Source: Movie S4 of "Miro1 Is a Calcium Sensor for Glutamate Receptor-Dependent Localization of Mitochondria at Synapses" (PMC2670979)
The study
The authors film mitochondria in dendrites of cultured rat hippocampal neurons and test what Miro1, an outer mitochondrial membrane protein with two calcium-binding EF hand domains, does in their transport and in the response to glutamate.

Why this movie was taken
It belongs to a comparison of neurons expressing the mitochondrial marker alone, with added wild-type Miro1, or with an EF hand mutant of Miro1. This is the wild-type Miro1 cell. Mitochondria carry the red fluorescent protein mtdsred2, apparently shown here as white on black. One dendrite lies along the length of the strip. Live confocal imaging covers -3 to -1 min and 10 to 12 min relative to the start of glutamate (30 µM, with 1 µM glycine). A title card reads "Miro1 WT cell before glutamate"; the later period presumably follows in the same file, with the gap between them not filmed. The caption gives one image every 2 s, but the frame count may fit 1 s better. Scale bar 10 µm.

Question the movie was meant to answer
How do mitochondria in a dendrite with added wild-type Miro1 behave before and after glutamate, and does their behaviour differ between the two periods?

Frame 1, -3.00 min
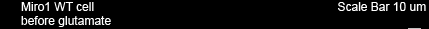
The system is the mitochondrial population of one dendrite in a cultured rat hippocampal neuron, marked by mtdsred2, with extra wild-type Miro1 on the outer mitochondrial membrane. Dendrites need local ATP and calcium buffering, especially near synapses, so some mitochondria travel along microtubules while many stay parked. Miro1, a GTPase anchored in that membrane, is known from other work to link mitochondria through TRAK/Milton adaptors to kinesin-1, and also to dynein. Dendritic microtubules have mixed polarity, so either motor could carry a mitochondrion toward or away from the soma.

Miro1's two EF hands make it a candidate calcium sensor. Glutamate, with glycine as co-agonist, should open NMDA receptors and, together with AMPA receptor depolarisation, raise dendritic calcium. If calcium binding to Miro1 uncouples or inactivates the motors, moving mitochondria should stop, probably where calcium is highest. Loss of ATP or of membrane potential, or damage to microtubules, could also stop them, which is why the EF hand mutant is the key comparison.

The neuron has not yet received glutamate, according to the title card, but no dendrite or mitochondrion is visible in this frame. Baseline motility therefore cannot be judged yet; the coming frames must supply it.

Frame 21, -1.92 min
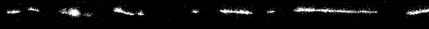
The dendrite now shows its resting mitochondrial population, before glutamate. The mtdsred2-filled organelles lie in single file along the shaft, with long stretches between them holding none bright enough to see. Some are short pieces only slightly longer than wide, others are elongated. If the title card's scale bar applies here, the longest stretch spans tens of micrometres, so it is probably several mitochondria lying end to end or overlapping rather than one organelle.

One rounded, very bright body has fainter material on both sides. It could be a cluster, a swollen mitochondrion or one passing over another, since the signal saturates and hides its internal structure.

Short mitochondria are often the more mobile ones in other neurons, but shape alone cannot tell which of these are being carried by motors. Because the earlier frame held only the title, nothing can yet be said about movement or any effect of the added Miro1. This arrangement is the reference for following displacement.

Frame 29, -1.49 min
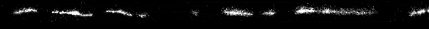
Before glutamate, this dendrite with added Miro1 has motile mitochondria beside parked ones, so motors are engaging some organelles here. Of the two short mitochondria at one end of the imaged stretch, the one nearer that end moves to its partner and meets it within about 2 to 4 s (images are 1 to 2 s apart), parts from it briefly, then rejoins it. Such quick touching and parting suits contact or overlap better than fusion, although a shared matrix marker cannot show mixing.

The rounded bright body spreads into a thinner, longer strand as one end extends toward that pair. This favours overlapping mitochondria being pulled apart over the earlier idea of a swollen one. A neighbouring elongated mitochondrion also advances one tip the same way.

Farther along, the mid-length mitochondrion lengthens toward a short neighbour, then returns to its former extent while the neighbour grows longer. A small mitochondrion probably crossed between them, though a tubule extending and retracting is possible. This goes opposite to the tip extensions, as mixed-polarity microtubules allow. The isolated small mitochondrion and the long stretch remain in place, so added Miro1 does not mobilise every mitochondrion.

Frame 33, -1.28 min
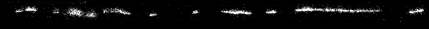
A short mitochondrion is being carried along the dendrite by motors. It starts almost touching the tip of the third elongated mitochondrion, hardly moves at first, then runs over the last two images, ending about 7 µm away, slightly more than its own length, toward the isolated small one. Its steady direction, while neighbours stay put, argues against whole-dendrite drift. Kinesin or dynein could be pulling, since dendritic microtubules run both ways. It may have split from that elongated mitochondrion, but a narrow gap was already there.

The strand beside the end pair also shifts its bulk the same way, leaving a small piece near its former tip. Fission, or separation of overlapping organelles, could explain this; blurring there prevents a choice. In the end pair a narrow gap reopens, again favouring contact over fusion.

The isolated mitochondrion, the two middle ones and the long stretch stay parked. The long stretch's apparent thinning is probably reduced image scatter, because other parked mitochondria sharpen too. Before glutamate, then, transport remains selective and intermittent.

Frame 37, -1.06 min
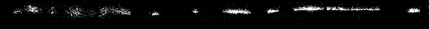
Transport pauses over part of this stretch but continues elsewhere. The small mitochondrion that motors had just carried now only jitters around its stopping point, and the isolated one beyond it holds its place. This fits the stop-and-go travel known in other neurons, where motors disengage or an organelle is tethered. Glutamate has not yet been added, so it cannot explain this stop.

Among the blurred mitochondria near the pair, the far part of the strand leaves it and reaches the inner tip of the third elongated mitochondrion within about two images. Signal drops at the strand's end as it rises by a similar amount at that tip, so a mitochondrion was probably carried across, about 10 µm, in the direction of the earlier run. The speckled look there is defocus and not evidence of fragmentation.

The long stretch develops a clear break at a spot that was already dim, with almost no shift of either part. This supports the earlier idea of mitochondria lying end to end, though fission at a thin neck is possible. At the end pair, the smaller mitochondrion draws slightly farther away. The mitochondrion at the opposite end of the dendrite shortens from one tip while the other stays put, probably by retracting or tilting out of the plane.

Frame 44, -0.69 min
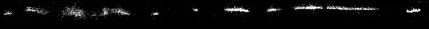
A motor-driven run carries the smaller mitochondrion of the end pair away from its partner, still before glutamate. It covers about its own length, roughly 7 µm, within 7 to 14 s, then nearly stops, so this is another short run followed by a pause. It heads opposite to the small mitochondrion carried earlier, so this dendrite supports transport both ways, as mixed-polarity microtubules would allow. The separation strengthens the case for contact or overlap within the pair, although brief fusion followed by fission remains possible.

The partner holds its outer end while its other end spreads toward the blurred strand, perhaps by tubule extension or by settling flatter in the focal plane. The faint piece between them moves back to the strand and is no longer distinct; it probably rejoined or overlapped it, but blur prevents certainty.

The previously carried mitochondrion and the others along the shaft stay parked, and the break in the long stretch persists without widening. The mitochondrion at the opposite end regains some length, favouring tilting over lasting retraction.

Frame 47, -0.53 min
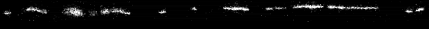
Motors re-engage the small mitochondrion that had paused, carrying it on in its original direction toward the isolated one. It barely moves at first, then covers about its own length by the end. Its earlier stop, still before glutamate, was therefore reversible, so a brief pause later on cannot by itself be read as a calcium-driven arrest.

Two other mitochondria come apart. The short one beside the long stretch first lengthens and thins as its outer tip advances, then a gap opens while its inner end stays put. The one at the far end of the dendrite separates in the last image, its outer part shifting outward. Motors pulling against an anchored end could promote fission, or two touching organelles could be sliding apart. Overlap now explains the far-end mitochondrion's earlier shortening and regrowth at least as well as tilting.

On the far side of the blurred body, a faint piece stands between it and the third elongated mitochondrion, apart from the piece that had earlier returned on the near side. The remaining mitochondria stay parked.

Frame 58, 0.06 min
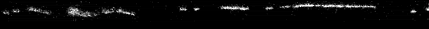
Transport stays active and in both directions. Motors carry the small mitochondrion on toward the isolated one, about 12 µm in one run, then after a pause of roughly 3 to 6 s they restart it, cutting the gap to less than half while the isolated one holds its place.

At the far end, the two separated pieces touch and part more than once, then the outer one jumps outward within one image to the limit of the filmed stretch, leaving the inner one behind. Reversible contact fits better than completed fission at the earlier separation.

In the long stretch, a bright body gathers at the outer end of the inner segment and moves into the break, which closes to a thin neck. The inner segment loses signal meanwhile, so a mitochondrion or part of one is probably crossing to the outer segment, by fusion or by sliding over it. The detached half of the short mitochondrion travels almost to the inner segment. The body that earlier reached the third elongated mitochondrion separates from it again, although the gap later narrows.

At the near end, a newcomer enters from beyond the filmed stretch behind the lone small mitochondrion, which itself moves outward.

The label passes zero, but no glutamate card has appeared, so this is probably still baseline.

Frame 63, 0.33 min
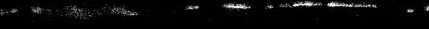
Motors finish delivering the small mitochondrion to the isolated one. It covers most of the remaining gap in the first two images, slows, then touches its parked neighbour by the end. Docking alone would look the same as fusion, and earlier contacts in this dendrite came apart, so lasting fusion cannot be claimed. The slowing could come from motor disengagement, tethering or the neighbour itself, and needs no calcium signal.

The long stretch reopens at its old break within one image, while its outer ends stay nearly fixed, and the facing end of the outer segment is now brighter. A body probably passed from the inner segment to the outer one during the brief contact, and the two remain separate mitochondria. The detached half of the short mitochondrion now pauses beside the inner segment, and the inner far-end mitochondrion creeps slightly toward it.

Near-end mitochondria dim and spread together while those farther along stay compact, so local defocus is likelier than swelling or fragmentation. Through the blur, the newcomer and the lone small mitochondrion briefly overlap and then part. Transport otherwise remains selective, probably still before glutamate.

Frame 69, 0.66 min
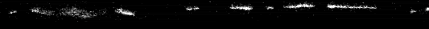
Before glutamate, as far as the movie shows, this dendrite now does little long-range transport; mitochondria mostly reshape and shift locally. In the long stretch, the segment nearer the middle mitochondria draws its tip about 7 µm back from the break, roughly doubling the gap, while the segment beyond stays put. Its bright core shifts inward too, so the segment is sliding and not only shrinking at one tip. This strongly favours separate organelles. The detached half of the short mitochondrion has become indistinguishable from the withdrawing segment, so it has fused with it or lies under it.

The larger middle mitochondrion also shortens from its inner tip while its other end barely moves, perhaps by tubule retraction or sliding overlap. The delivered mitochondrion and the isolated one resolve into two bodies across a narrow gap, favouring docking over lasting fusion.

At the near end, the newcomer backs out of view, while the lone small mitochondrion remains. The inner far-end mitochondrion reverses its earlier creep and edges outward. As the third elongated mitochondrion returns to focus it is a single compact rod with a clear gap on its inner side, and the body that had left it now lies at the end of the blurred strand, so that separation lasted.

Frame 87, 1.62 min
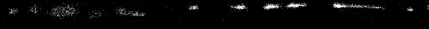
Still probably before glutamate, the larger middle mitochondrion hands material to its smaller neighbour. A faint piece crosses first; later the larger one stretches, and a bright part of it detaches and runs about 12 µm outward to join the smaller one within a few images. The larger one ends shorter and dimmer by about a third, while the smaller ends about twice as long and bright. Fission followed by fusion would do this, but so would one mitochondrion sliding out from the larger and docking at the smaller; a shared matrix marker cannot separate these. The segment of the long stretch nearer them also pulls its outer end back, thins toward the smaller one, bridges to it and parts, so it may have contributed a little.

The segment beyond creeps outward while the isolated mitochondrion holds station and the far-end one edges out and back, widening the break without whole-dendrite drift.

Near the other end, another newcomer enters the filmed stretch and runs outward to meet the lone small mitochondrion. The blurred body sharpens into a thin strand nearly continuous with its neighbour, then blurs again, so swelling or fragmentation is unlikely. The third elongated mitochondrion thins as its outer tip advances. Short runs therefore continue, although no glutamate card has been shown.

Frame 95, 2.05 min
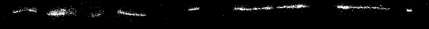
The middle mitochondria trade contacts again, through local remodelling and without long-range transport. The smaller one, which had just gained a body from its larger neighbour, extends back toward it over about 8 to 16 s while also bridging to the segment of the long stretch on its other side. By the last few images it joins the larger one and a new break separates it from the segment, which has grown to well over its former length. Fusion at one end with fission at the other would pass matrix along the row, as could overlapping organelles sliding apart.

The outer segment shifts outward as a unit over the last four or five images, while the isolated and far-end mitochondria stay parked, so motors or local tension are probably moving it.

Near the other end, a thin bridge links the lone small mitochondrion and its partner within two images, but their return to focus may reveal an existing connection. The blurred body narrows into a compact rod, again arguing against swelling. No glutamate card has appeared, so this plasticity is probably still baseline.

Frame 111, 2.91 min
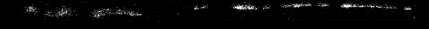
Motors and contacts keep redistributing mitochondria, and with no glutamate card shown this is probably still baseline. The docked pair shortens to one compact body, then lengthens outward and resolves into two with a gap. One stays near the isolated mitochondrion's former place, so the delivered mitochondrion probably slid past it and moved on. Both shifting outward together is possible, but docking again fits better than lasting fusion.

The inner segment of the long stretch extends its outer tip steadily toward the outer segment, more than halving their break, while its inner end shifts far less. A small piece is separated from that tip by the end, perhaps the short mitochondrion that merged earlier. The smaller middle mitochondrion parts from the larger within a few images, so that join was also reversible.

Near the other end, a faint piece leaves the lone small mitochondrion's partner and reaches the blurred body. The blurred body's outer part then separates, forms a strand with its faint neighbour beyond, and draws in to it, so material moves outward along this stretch in steps. The lone small mitochondrion parts from its partner and later runs back to join it. The final blurring there is defocus, not fragmentation.

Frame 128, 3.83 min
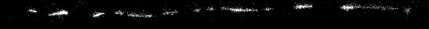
Probably still at baseline, since no glutamate card has appeared, motors resume outward transport and stretch one mitochondrion toward its neighbours. The third elongated mitochondrion first separates from the material beside it and stays compact. From mid-interval its outer tip then advances until it is about twice as long, while its inner end hardly moves. By the end it is three pieces, the outermost well ahead toward the docked pair. Pulling against an anchored end could have driven fission, but overlapping mitochondria sliding apart would look the same.

The small piece lying in the break of the long stretch moves outward to the outer segment and merges with or overlaps its end. The inner segment retracts its inner end while its outer end barely moves, arguing against dendrite drift. The larger middle mitochondrion extends inward toward the docked pair, whose outer member runs out to meet it, so movement remains bidirectional.

Near the other end, the small mitochondrion puts out a tip from which a thin piece detaches and travels outward to the next rod, joining it. Several small mitochondria are thus carried outward at once. The near-end mitochondria resharpen into compact rods, confirming their earlier blurring as defocus, not fragmentation.

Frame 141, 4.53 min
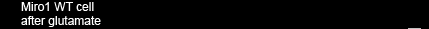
Baseline ends with transport still active, so the coming post-glutamate footage can be judged against a dendrite whose motors were working. The outermost of the three pieces from the third elongated mitochondrion keeps running outward and meets the inner member of the docked pair, and the two advance as one. The outer docked member meanwhile joins the tip that the larger middle mitochondrion had extended. The advancing body then reaches this joined tip, a gap opens behind it, and the outer docked member ends on the inner side, apart from a shortened middle mitochondrion. Fusion and fission could produce this exchange of partners, but so could organelles sliding past one another.

In the outer segment of the long stretch, a bright part shifts outward by about 10 µm, as if the small piece that had merged there were moving on. Its thin tail reaches the far-end mitochondrion, and a gap opens within it at the end. The inner segment stays parked. The near-end mitochondria blur in place through defocus.

The new card confirms that everything so far preceded glutamate. Baseline holds 120 images, two minutes by the filming period or four by the stated 2 s interval, so the labels run about 1.6 to 3.2 times too long. The card shows no mitochondria, so any response remains unseen.

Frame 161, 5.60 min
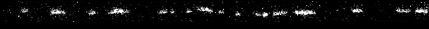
The dendrite is now in glutamate, by the caption 10 to 12 min after its start, and still holds a row of discrete mitochondria. NMDA receptors have probably let calcium in for minutes, so Miro1's EF hands could be calcium-loaded and motors disengaged, but no calcium signal is shown and one arrangement cannot reveal arrest.

Several mitochondria remain elongated rods beside short pieces, which argues against wholesale rounding of the population. The long stretch is gone: no mitochondrion now exceeds about 17 µm, whereas the outer segment had run for about 40 µm shortly before. It had begun to come apart during baseline, so separation of touching mitochondria or transport in the unfilmed gap could explain this. Fission is also possible; in other cultured neurons, 30 µM NMDA for 30 min fragments mitochondria in most cells (PMC5776080). Individual mitochondria cannot be matched to their earlier selves. Their grainier edges probably reflect more noise in this recording; mtdsred2 does not report membrane potential, so this is not evidence of depolarisation.

These positions are the post-glutamate reference: if runs and contacts stop from here, arrest is supported.

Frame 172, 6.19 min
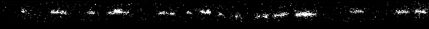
In glutamate, the mitochondria of this dendrite hold station: every rod and short piece keeps its place, no small mitochondrion makes a run, and the gaps between neighbours neither open nor close. A baseline interval of similar labelled length contained repeated runs, contacts and separations, so this stillness points toward arrest. It lasts only ten to twenty seconds of real time, however, and single mitochondria also paused before glutamate. What is new is that the whole population is quiet at once.

Calcium entering through NMDA receptors and binding the EF hands of Miro1 would probably uncouple or inactivate the motors, and extra wild-type Miro1 could strengthen that brake. ATP depletion or microtubule damage could also stop transport, and this cell alone cannot separate them.

Several mitochondria toward the near end broaden briefly and then return to thin rods in place, which fits passing defocus, not swelling. The elongated mitochondria keep their length, so arrest occurs without visible rounding or fragmentation here.

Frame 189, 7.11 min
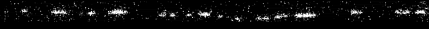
The arrest holds: every mitochondrion in this glutamate-treated dendrite again keeps its place, so the quiet period now covers about 30 to 60 s. Baseline stretches of this length nearly always held a run, a tip extension or a contact made or broken. Here the ends of the rods shift by no more than about 1 µm, so local remodelling has nearly stopped along with long-range transport. Brief gaps within the closely spaced short pieces come and go with the grainy signal and are not fission.

The near absence of even short creeping suggests mitochondria that are disengaged from motors or held to their tracks, probably through calcium-bound Miro1, rather than motors that are merely slowed. Lost ATP could look the same. Stopping in place would keep ATP supply and calcium buffering beside active synapses, although neither synapses nor calcium is labelled here. The rods still show no rounding.

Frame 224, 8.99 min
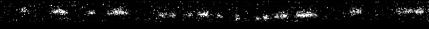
Glutamate has strongly suppressed mitochondrial movement in this dendrite but not abolished it. The outermost mitochondrion at the far end creeps inward by about 3 to 4 µm, and its neighbour's facing end extends slightly, closing the gap between them over about 15 to 30 s; then they hold. The neighbour's inner end and most mitochondria farther along stay put, so whole-dendrite drift is unlikely. The two may have fused or only touch or overlap; baseline contacts often came apart. Slower still, one rod in mid-dendrite has drawn in its outer end by 2 to 3 µm since filming in glutamate began.

A motor still engaged on these mitochondria, or tubule extension and retraction or slack in a tether, could produce such creep. Calcium-bound Miro1 would then probably disengage most motors rather than every one, and a dendrite-wide loss of ATP or of tracks becomes somewhat less likely.

Elsewhere, through one to two minutes of filming in glutamate, no mitochondrion makes a run, and the other rods keep their length without rounding.

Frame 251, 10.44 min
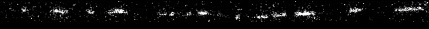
The glutamate-treated dendrite returns to almost complete quiet. The far-end mitochondrion that had crept inward now stays against its neighbour, and their combined outer ends hold still. That creep was therefore a brief, isolated movement and not the start of recovered transport. The contact lasts through this interval, about 27 to 54 s. Meanwhile the outer member loses roughly a quarter of its signal and its neighbour gains about a tenth, so the two become more even. Matrix mixing after fusion would do this, but one organelle sliding over the other, or the outer one tilting out of focus, could too.

Elsewhere every rod and short piece keeps its place. The one small piece that dims among the closely spaced ones does so only for a single image, so loss or departure cannot be inferred.

With roughly one and a half to three minutes now filmed in glutamate and no run seen, chance pausing of so many mitochondria is an unlikely explanation. Calcium-loaded Miro1 holding motors disengaged is still the probable cause, though neither calcium nor ATP is measured. Elongated rods persist, so the arrest is sustained without visible rounding.

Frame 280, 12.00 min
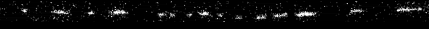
The arrest persists to the end of filming: every rod and short piece in the glutamate-treated dendrite keeps its place for about another 30 to 60 s. The small mitochondrion that had dimmed among the closely spaced ones reappears where it was, so it had neither left nor been lost. The far-end pair stays in contact and its outer end moves by no more than about 1 µm, though the outer member dims further and fusion remains unproven.

Before glutamate, this dendrite showed intermittent runs both ways and frequent contacts and separations. In the later period, with as many images, it shows one short creep, one slowly shortening rod and no run. Calcium acting through Miro1's EF hands probably disengages the motors, with extra wild-type Miro1 supplying more sensor. ATP loss, microtubule damage or light damage could also contribute, and the noisier signal could hide a very faint moving mitochondrion. The elongated rods persist, so wholesale fragmentation does not explain the arrest. Testing the role of EF hands, or of added Miro1, requires the mutant and marker-only cells.

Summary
Motors carry some mitochondria along dendritic microtubules while others stay parked. Miro1 links mitochondria to those motors and, through its EF hands, could make that link calcium-sensitive. Before glutamate (labels -1.92 to about 4.5 min, 120 images, two to four minutes of real time), this dendrite showed short runs in both directions, with pauses. One small mitochondrion was carried in stages to a parked neighbour (-1.28 to 0.33 min), while another ran the opposite way (-0.69 min). Mitochondria also extended tips, repeatedly met and parted, and handed bodies to neighbours (0.06 to 4.53 min). Filming resumed in glutamate, by the caption 10 to 12 min after its start (labels 5.60 to 12.00 min). Mitochondria then held their places, apart from one short inward creep before 8.99 min and one rod that slowly shortened, and rods persisted without obvious rounding. Calcium entering through NMDA receptors and binding Miro1 probably disengaged most motors, but neither calcium nor motor attachment was imaged. Miro's part as the calcium sensor is widely accepted, but how it stops the motors is not settled (PMC4211407).

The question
The behaviour differs clearly between the two periods. Before glutamate, mitochondria moved both ways and changed neighbours: the arrangement along the dendrite correlates only about 0.25 with itself 60 images later. In glutamate the same measure is about 0.95; the frames at 5.60 and 12.00 min show nearly the same row, with one contact formed at the far end and no runs between them.

The companion movies help with the cause. The marker-only dendrite also becomes still in glutamate (0.63 before, 0.98 after), so arrest does not need added Miro1. The EF hand mutant dendrite keeps moving (0.57 before, 0.40 after), so glutamate at this dose does not inevitably exhaust ATP or destroy tracks, and working EF hands are probably needed for the stop. That is one dendrite per condition. Arrest began somewhere in the unfilmed gap, and whether added wild-type Miro1 raises motility or strengthens the brake cannot be judged from single cells.

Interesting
1. Baseline mitochondria repeatedly touched and parted, and the larger middle mitochondrion passed a body to its smaller neighbour (1.62 min). Transport may promote transient fusion and content sharing. I am confident of the transfer but unsure of fusion. Photoactivating matrix GFP in one partner, with an outer-membrane marker, would test it.

2. Tip extension and contact-making nearly ceased along with runs in glutamate. The same motors may drive both, so calcium could restrict mixing as well as transport. The one contact made in glutamate lasted, and its two members became more even in brightness, as mixing would produce. I am confident both kinds of movement fell, less sure why, and unsure of mixing. Comparing tip dynamics and fusion in wild-type and EF hand mutant cells, with calcium imaging, would help.

3. After the gap no mitochondrion exceeded about 17 µm, whereas one segment had run for about 40 µm late in baseline, though it was already coming apart. Early fission, separation of touching mitochondria or transport could explain this. Confidence is low, since individuals cannot be matched and the field may have shifted. Continuous filming through glutamate addition, with and without Drp1 inhibition, would distinguish them.

